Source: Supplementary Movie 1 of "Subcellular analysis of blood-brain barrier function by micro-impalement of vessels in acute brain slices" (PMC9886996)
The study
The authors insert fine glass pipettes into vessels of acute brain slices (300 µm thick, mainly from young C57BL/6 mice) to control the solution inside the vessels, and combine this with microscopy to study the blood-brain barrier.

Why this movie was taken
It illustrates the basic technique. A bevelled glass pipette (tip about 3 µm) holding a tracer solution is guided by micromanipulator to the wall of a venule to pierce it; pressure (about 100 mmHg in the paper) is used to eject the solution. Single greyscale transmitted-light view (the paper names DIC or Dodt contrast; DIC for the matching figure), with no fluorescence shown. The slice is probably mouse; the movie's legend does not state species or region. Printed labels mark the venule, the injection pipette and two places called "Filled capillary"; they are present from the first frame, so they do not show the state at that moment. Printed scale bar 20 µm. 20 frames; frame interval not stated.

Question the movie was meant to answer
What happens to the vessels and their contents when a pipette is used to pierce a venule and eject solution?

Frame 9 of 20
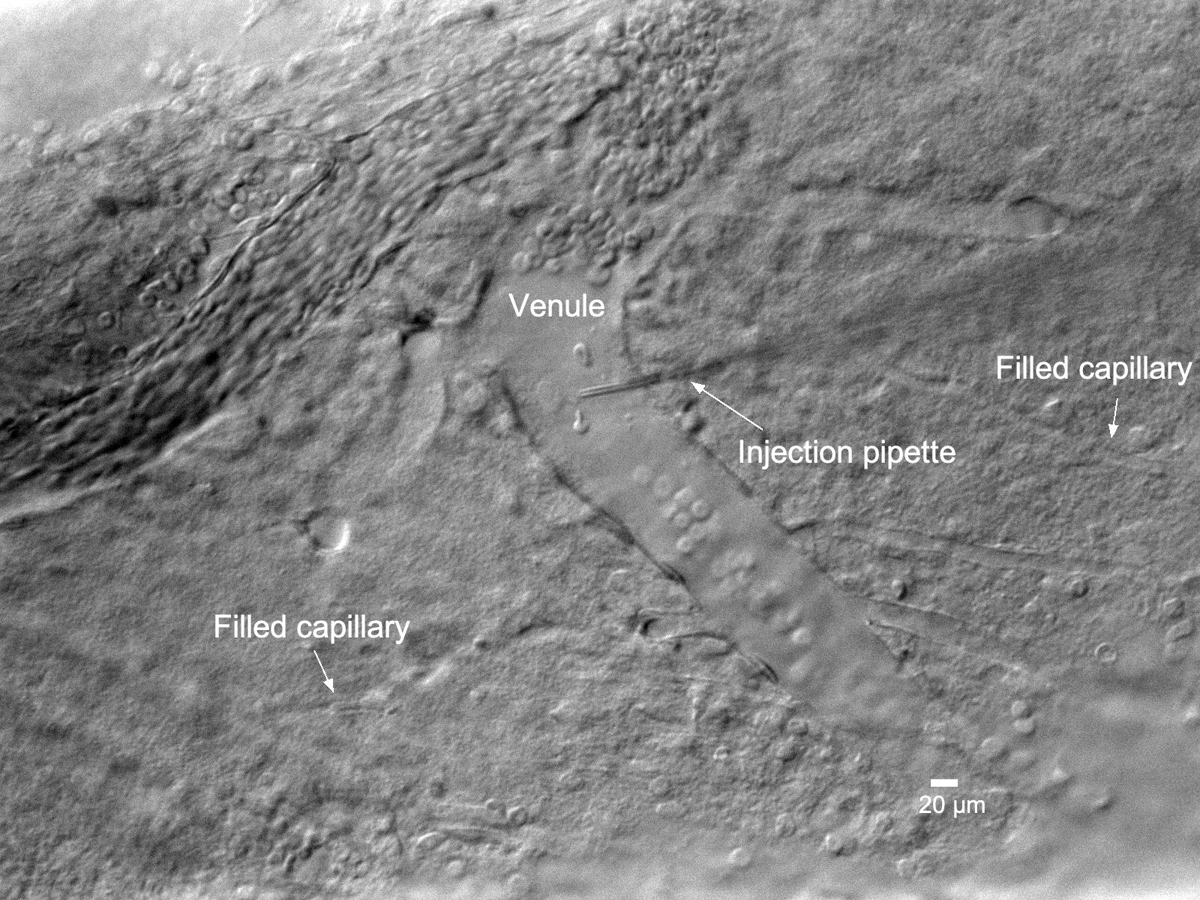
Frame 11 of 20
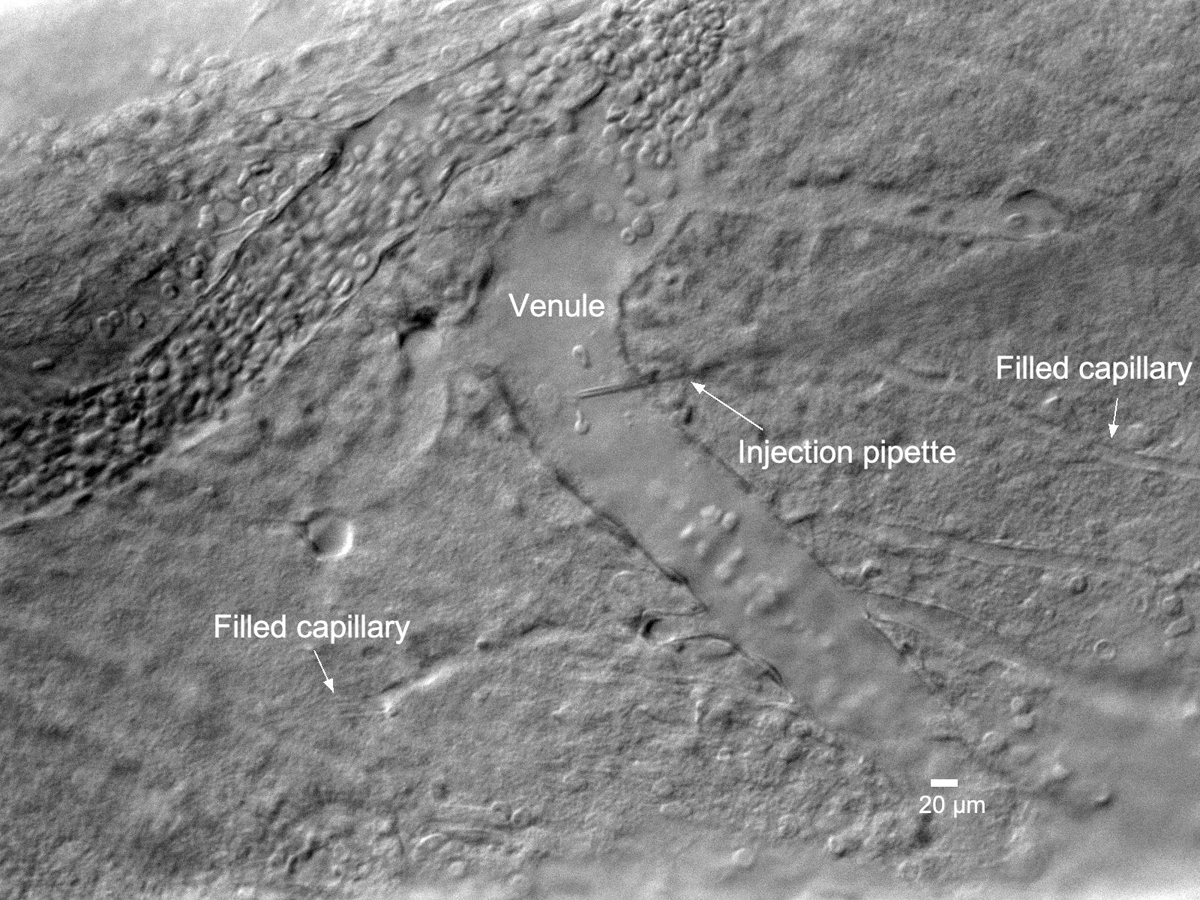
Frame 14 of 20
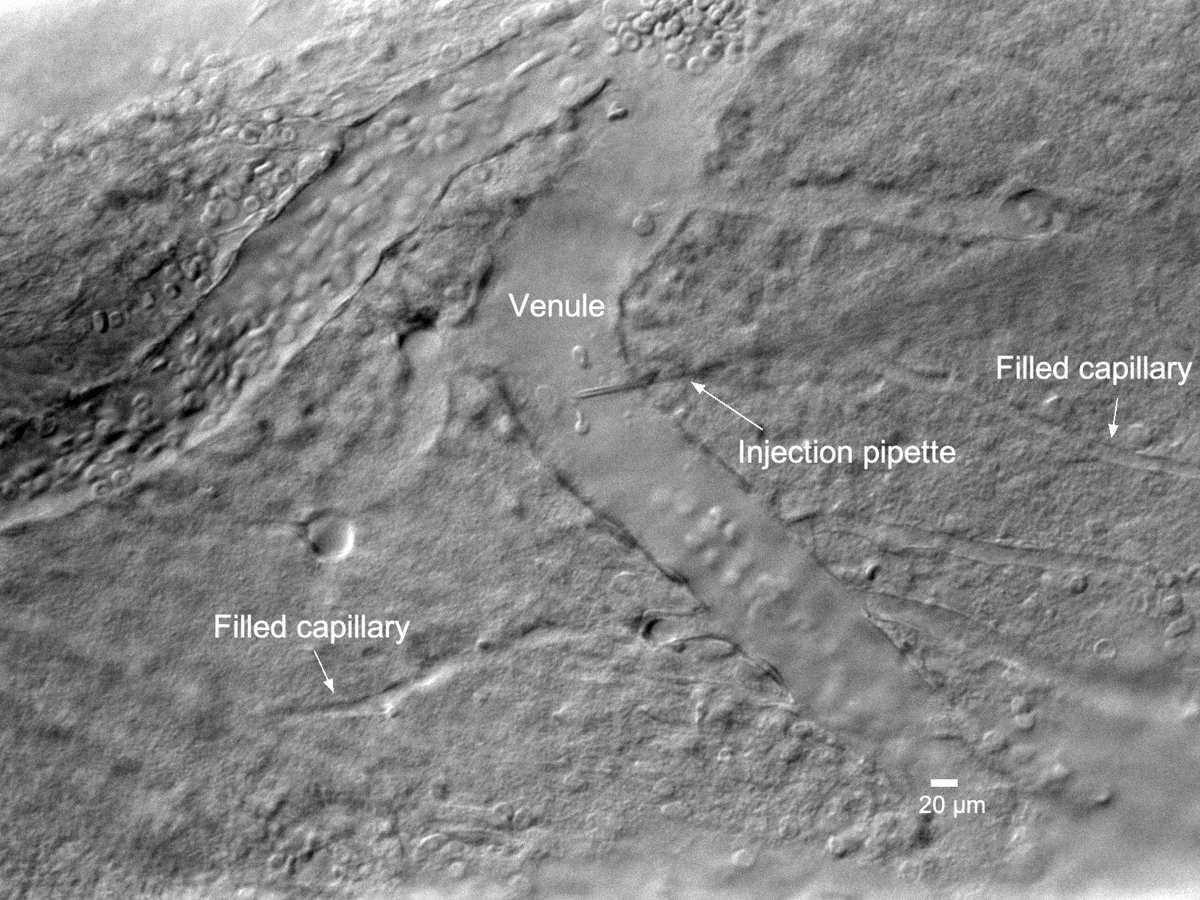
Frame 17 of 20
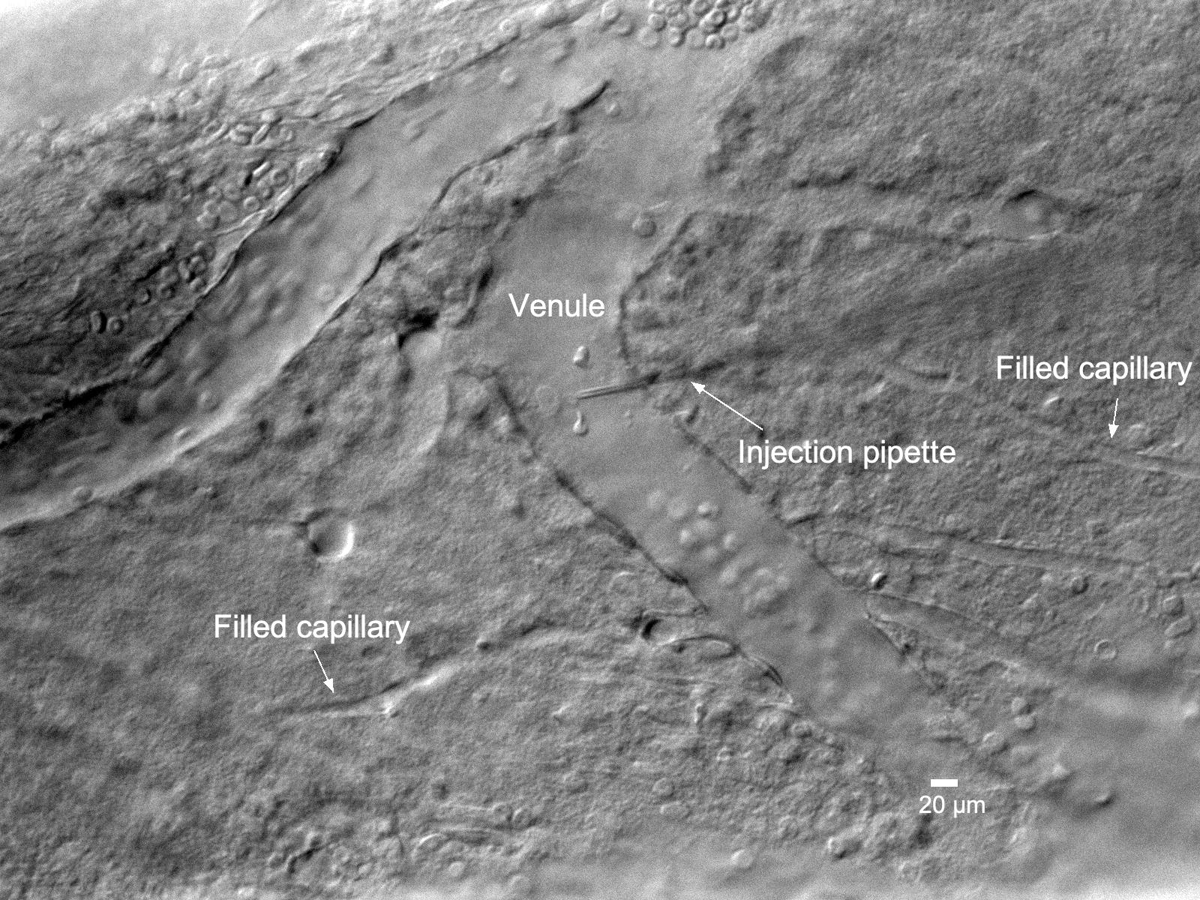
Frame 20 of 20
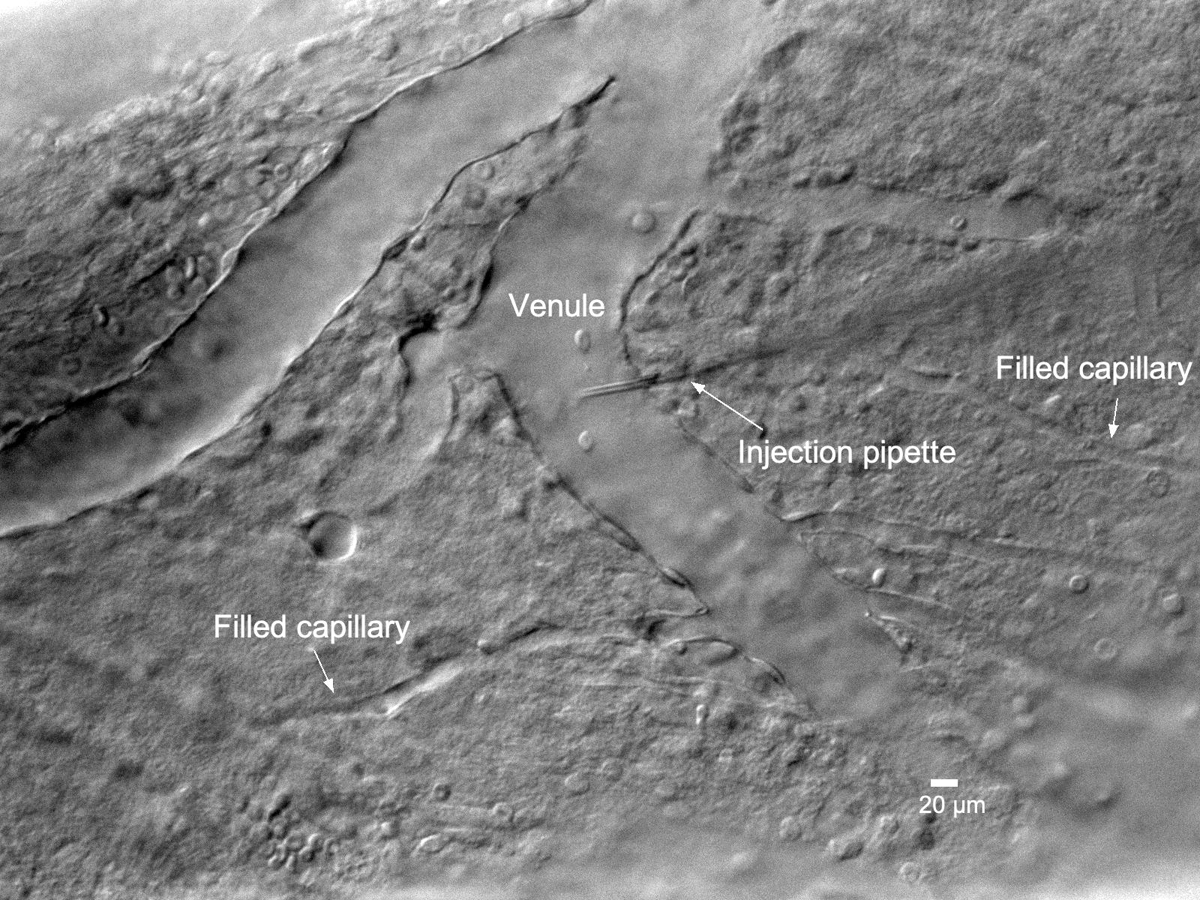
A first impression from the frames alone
A capillary opens in steps from the venule outward and stays open through later lulls. Seen: a firm outline starts at the venule at frame 9, reaches the middle stretch and fork by frames 10-11, and reaches the label at frame 12. It then persists through the slower-flow frames 14 and 17. The last step coincides with the second surge, and the tissue around it holds focus. The venule itself cleared within one frame step, so the capillary lagged well behind it. Inference: collapsed or constricted segments may each need a threshold pressure to open, then stay open at lower pressure (hysteresis). The fork could be the point of delay. A simple alternative is that residual pressure during lulls keeps it open. Pericyte involvement is a guess.

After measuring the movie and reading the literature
A brain capillary fills outward from the venule
When solution was pushed into a small vein in a brain slice, one side capillary became clearly outlined from the vein outward over about five frames and stayed that way, but the movie does not show that it needed a threshold pressure to open or that pressure ever fell afterwards.

The first reader proposed that a capillary opens in steps, each needing a threshold pressure, and stays open when pressure drops. The tests this needs (a pressure record, a tracer in the lumen, depth stacks) do not exist for this movie. The one substitute test of widening came out against opening at the last step.

What is seen: a pipette pierces a venule and flushes it. In one of three side branches checked, in one movie, a sharp outline advances outward. Contrast rises near the venule at frame 9, in the middle at 10, before the fork at 11, at the label at 12 and slightly beyond at 13, with some mixed positions. A shifted path in plain tissue shows no such change. The outline persists in frames 14 and 17. The other two branches do not repeat it: one was already wide and lost its red cells in a single step, and the other only became slightly clearer.

Several measurements go against the proposal. Faint walls were already visible at the label before injection and faded for about three frames before returning. One stretch appeared during weaker streaking at frame 11. The far venule cleared later than the capillary. The fork did not clearly delay the front. With an unknown frame interval, steps may be samples of a continuous advance.

Hysteresis requires pressure to fall while the vessel stays open. The slice was pushed apart by up to 5 px as injection began and did not clearly spring back at frames 14 or 17. This suggests, without proving, that pressure remained; the Methods say it was constant.

If the distal segment had inflated, neighbouring tissue should have spread. It did not (-0.08 and +0.02 px), although the same test detects simulated widening of about 0.5-1.3 px. The larger value one step earlier is partly matched in tissue elsewhere. Some focus change also cannot be excluded, since one tissue patch lost about 11% of its texture. Widening and simple exchange of contents therefore remain about equally likely.

The source paper already states that slice capillaries collapse without flow and fill to full diameter on injection, and Fig. 1a shows this capillary filled. A slice protocol describes the same collapsed state. Only the outward order in one capillary is left, as expected when a branch fills from one end.

The movie's scale bar disagrees with Fig. 1a by about 2.5-fold.

Verdict: an ordinary filling front, seen once; threshold, hysteresis and pericyte claims are unsupported.

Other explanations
Rivals 2 and 3 are versions of the best explanation and make up its 80%.
(1) Per-segment opening threshold with hysteresis (first reader): about 5%. For: outward order and persistence in 1 of 3 branches. Against: no measured pressure; no clear sign that it fell at frames 14 or 17; one step falls in the frame 11 lull; a neighbouring branch cleared at once; frame interval unknown, so steps may be sampling.
(2) Fluid or cell replacement in an already patent tube, with little widening: about 40%. For: faint walls at the label in frames 6-8; no flank spreading at frames 11 to 12; red cells swept from an already open branch. Against: a round profile nearby looks enlarged.
(3) Reopening of a collapsed lumen, without threshold hysteresis: about 40%. For: authors say slice capillaries collapse and regain full diameter; sharply bounded edge in frame 10. Against: the flank test.
(4) Focus or tilt alone: about 8%. For: the slice is stretched during frames 8-11, the label outline fades before returning, one patch loses about 11% texture. Against: shifted path flat, ordered front, persistence.
(5) Pericyte relaxation or delay at the fork: about 3%. No label or drug; no clear halt at the fork.
(6) Splice or display change: about 4%. Brightness differs at frames 9-11 and 14, but cells and tissue evolve in order.

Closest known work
Nearest: PMC9886996 (source, opened): same movie and event, filling and reversal of collapse stated. Left as new: only the outward frame-by-frame order in one capillary.
PMC9089234 (opened): depressurised slice vessels are either maximally dilated or collapsed, likely from tissue pressure; same starting state, no repressurisation.
PMC9225307 (opened): 40 mmHg in a cannulated arteriole pressurises its attached capillary tree; isolated vessels, no reopening account in the passages read.
PMC12246029 (opened): modelling of collapse that propagates along tubes at a lower pressure than it starts; not capillary reopening.
PMC12634987 (opened): brain microvessels dilate passively in pressure surges in vivo; no refilling front.
PMC4614491 (not opened, abstract): reopening of collapsed airways, analogy only.

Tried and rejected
Flank spreading as a widening test: recovers synthetic widening, but real steps do not convincingly exceed the parallel-tissue control, and the distal step is null. Other branches as repeats: 0 of 2 show an outward sequence. The contrast sample for the right-hand label in a check was misplaced by about 80 px and is not used. Ring-vessel width: unstable, the minimum jumps between two edges. Streak coherence as flow speed: falls as cells leave, so the frame 17 lull is not secure. Red-cell spacing by autocorrelation: no usable peak. First displacement script failed, rewritten. Ten searches found no paper on segmental reopening pressure of slice capillaries; this cannot exclude one.

